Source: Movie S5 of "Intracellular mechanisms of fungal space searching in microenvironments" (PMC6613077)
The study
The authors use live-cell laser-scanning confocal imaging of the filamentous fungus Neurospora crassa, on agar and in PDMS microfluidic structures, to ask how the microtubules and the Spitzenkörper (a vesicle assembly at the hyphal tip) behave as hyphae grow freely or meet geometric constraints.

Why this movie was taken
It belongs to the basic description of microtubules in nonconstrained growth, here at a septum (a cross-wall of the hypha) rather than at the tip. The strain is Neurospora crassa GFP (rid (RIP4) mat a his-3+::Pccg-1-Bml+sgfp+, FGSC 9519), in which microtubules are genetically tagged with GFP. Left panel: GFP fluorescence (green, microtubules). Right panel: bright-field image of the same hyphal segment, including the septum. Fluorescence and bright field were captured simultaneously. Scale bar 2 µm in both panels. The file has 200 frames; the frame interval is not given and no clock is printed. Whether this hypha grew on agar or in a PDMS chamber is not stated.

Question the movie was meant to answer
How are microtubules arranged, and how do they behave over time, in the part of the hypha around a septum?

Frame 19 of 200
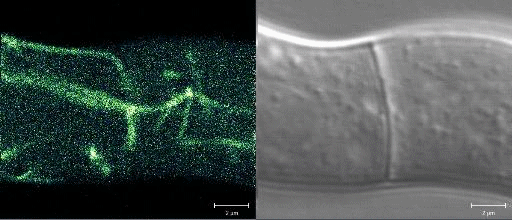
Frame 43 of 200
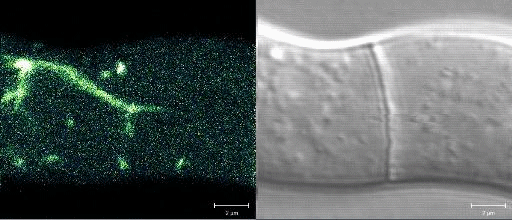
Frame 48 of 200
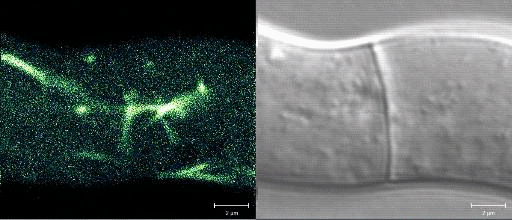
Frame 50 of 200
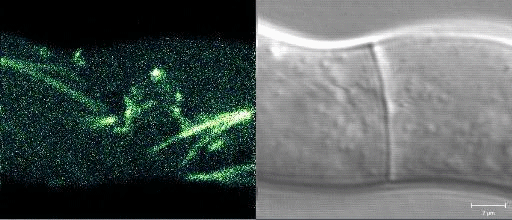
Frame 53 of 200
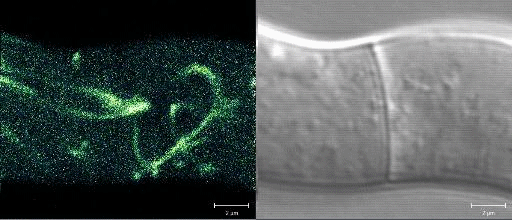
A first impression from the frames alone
Branched microtubule bundles pass through the septal midpoint in bursts, as if assembled polymer were itself cargo. Seen: bundles and short segments repeatedly gather at one fixed point on the septum. They then lie mostly in the next compartment a few frames later (about 46-50, 88-91, 101-109, 127-131, 140-144, 191-194), and the region clears between passages. A segment at 107-109 keeps nearly the same length as it passes. Known: Neurospora septa have an open central pore and cytoplasm streams through it. Inference: ready-made microtubule networks are moved between compartments, so the array near the tip may partly be imported rather than assembled locally. The background describes arrangement at a septum, not bulk transfer of polymer. Matching between frames is uncertain because of the fast turnover and the single optical section.

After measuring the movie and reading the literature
Some ready-made microtubules drift through a fungal pore
In one fungal thread, pieces of already assembled microtubule appear to drift with the surrounding cytoplasm through the central hole of a cross-wall (3 of 7 passages inspected), while others snag on the wall or drift back.

What is missing comes first: nothing was photomarked, there is one optical plane, one septum and no stated frame interval. No test here can prove that a bundle beyond the septum is the one seen before it.

Neurospora hyphae are divided by septa with an open central pore through which cytoplasm and nuclei flow. The question is whether microtubules grow through the pore or are carried through ready-made.

They cross at one place. Averaged over 200 frames, polymer forms a funnel leading to the midpoint of the septum, a bright spot there and a thin jet beyond. The order is upstream, pore, downstream, though only two of three direction tests pass (0.02, 0.013, 0.11). Counting every occupied period without choosing, polymer was upstream before and downstream after in 7 of 17, the reverse in none (p 0.018); a taller window weakens this to 5 against 1 (p 0.30).

The best evidence for carriage comes from the bright-field panel. Untagged granules drift the same way as the microtubules, by about 0.35 µm per frame upstream of the septum, and the two fluctuate together (smoothed r 0.48, 0.45; raw only 0.25, 0.19). The septum does not move, and the coupling survives masking of the microtubules. In 3 of 7 passages inspected the rear of a bundle crosses as well as the front (102-104, 107-109, 127-131). A filament growing through with its base fixed would leave its rear behind. I judge, by inference, that some pre-assembled polymer is carried through this pore by flow (0.75).

The first reader's picture needs trimming. The segment at 107-109 keeps its length but loses 37% of its signal. At 88-93 about a third of the network crosses and the larger part retreats; at 46-50 part stays pinned. The cluster at 143-144 cannot be traced to the pore, and 191-194 fits growth as well. Bundles lodge for up to 25 frames and the persistence is the same on both sides, so there is no pore-specific burst. That imported polymer builds the tip array is untested.

The paper says microtubules pass through the central septum and plots the average of this recording (Fig. S9); Fig. S33 shows only membrane-stained septa. The passages I searched do not say how microtubules pass. Bulk flow in Neurospora is well known, and the most relevant paper could not be opened; I suspect it already describes microtubules moving with the flow. This is a familiar process caught at an informative place. A photoconverted stripe upstream of the septum would settle it.

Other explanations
1. Growth through the pore, with shrinkage or severing behind. For: continuous strands across the pore at 191-194 and about 18-26; fast turnover is established. Against: trailing ends cross in 3 of 7 passages; untagged granules move alike. As the sole cause 0.15; contributing 0.7. Missing test: photomarking.
2. Out-of-plane appearance and disappearance mistaken for passage. For: single section, signal changes of -37% to about +90%. Against: fixed convergence point, ordered lags, 7 against 0 direction count. As the sole cause 0.07; responsible for some listed events (probably 140-144) 0.6. Missing test: volume imaging.
3. Motor-driven sliding. For: branched, bent bundles. Against: coupling to granules, though motors moving everything together would look the same. 0.1. Missing test: motor mutants.
4. Nucleation or anchoring at the septal pore. For: static segments along the septum (28-30, 71-82), maximum at the pore, long lodged runs. Against: objects leave downstream. Some capture likely; as an explanation of passage 0.05.
5. Stage drift or duplicated frames: excluded.

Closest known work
Nearest opened: PMC3741187 (MTB-3, passages): same species; plus ends move both ways, faster than cytoplasmic bulk flow, and microtubules are 'trapped' in the pore during septation. Left as new: direct signs of polymer pieces, trailing ends included, moving through a mature pore together with granules, at one septum.
PMC2694278 (read in full): streaming up to 60 µm/s, pores kept clear for cytoplasm and large organelles; microtubules not discussed as cargo.
PMC4011870 (passages): cytoplasm and nuclei flow freely through the pore; no microtubule transfer in those passages.
PMC5133687 (passages): review; nothing on this there.
Not openable: PMC2794216 (Ramos-García 2009, 'Cytoplasmic bulk flow propels nuclei in mature hyphae of Neurospora crassa'); I recall, unverified, that microtubules also move with the flow, so it is probably closest. Mouriño-Pérez 2006 (cited) was not available. No search hit described microtubule pieces as pore cargo.

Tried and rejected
Direct left->right polymer correlation as proof of transfer (p 0.22). 'Bursts with clearing' as a pore-specific rhythm (same autocorrelation on both sides). The unbiased release count as stand-alone proof (one of four settings p 0.30). Conversion to µm/s: no interval is stated for this movie. The printed polymerisation rate, 26.4 µm/s, is implausibly fast and probably a unit slip for µm/min, so it was not used to exclude growth. Lower non-polymer background right of the septum (40-44 against 47-49) could be out-of-focus polymer. Septum edge wobble at the pore (SD 1.6 against 1.0-1.2 px) not pursued.

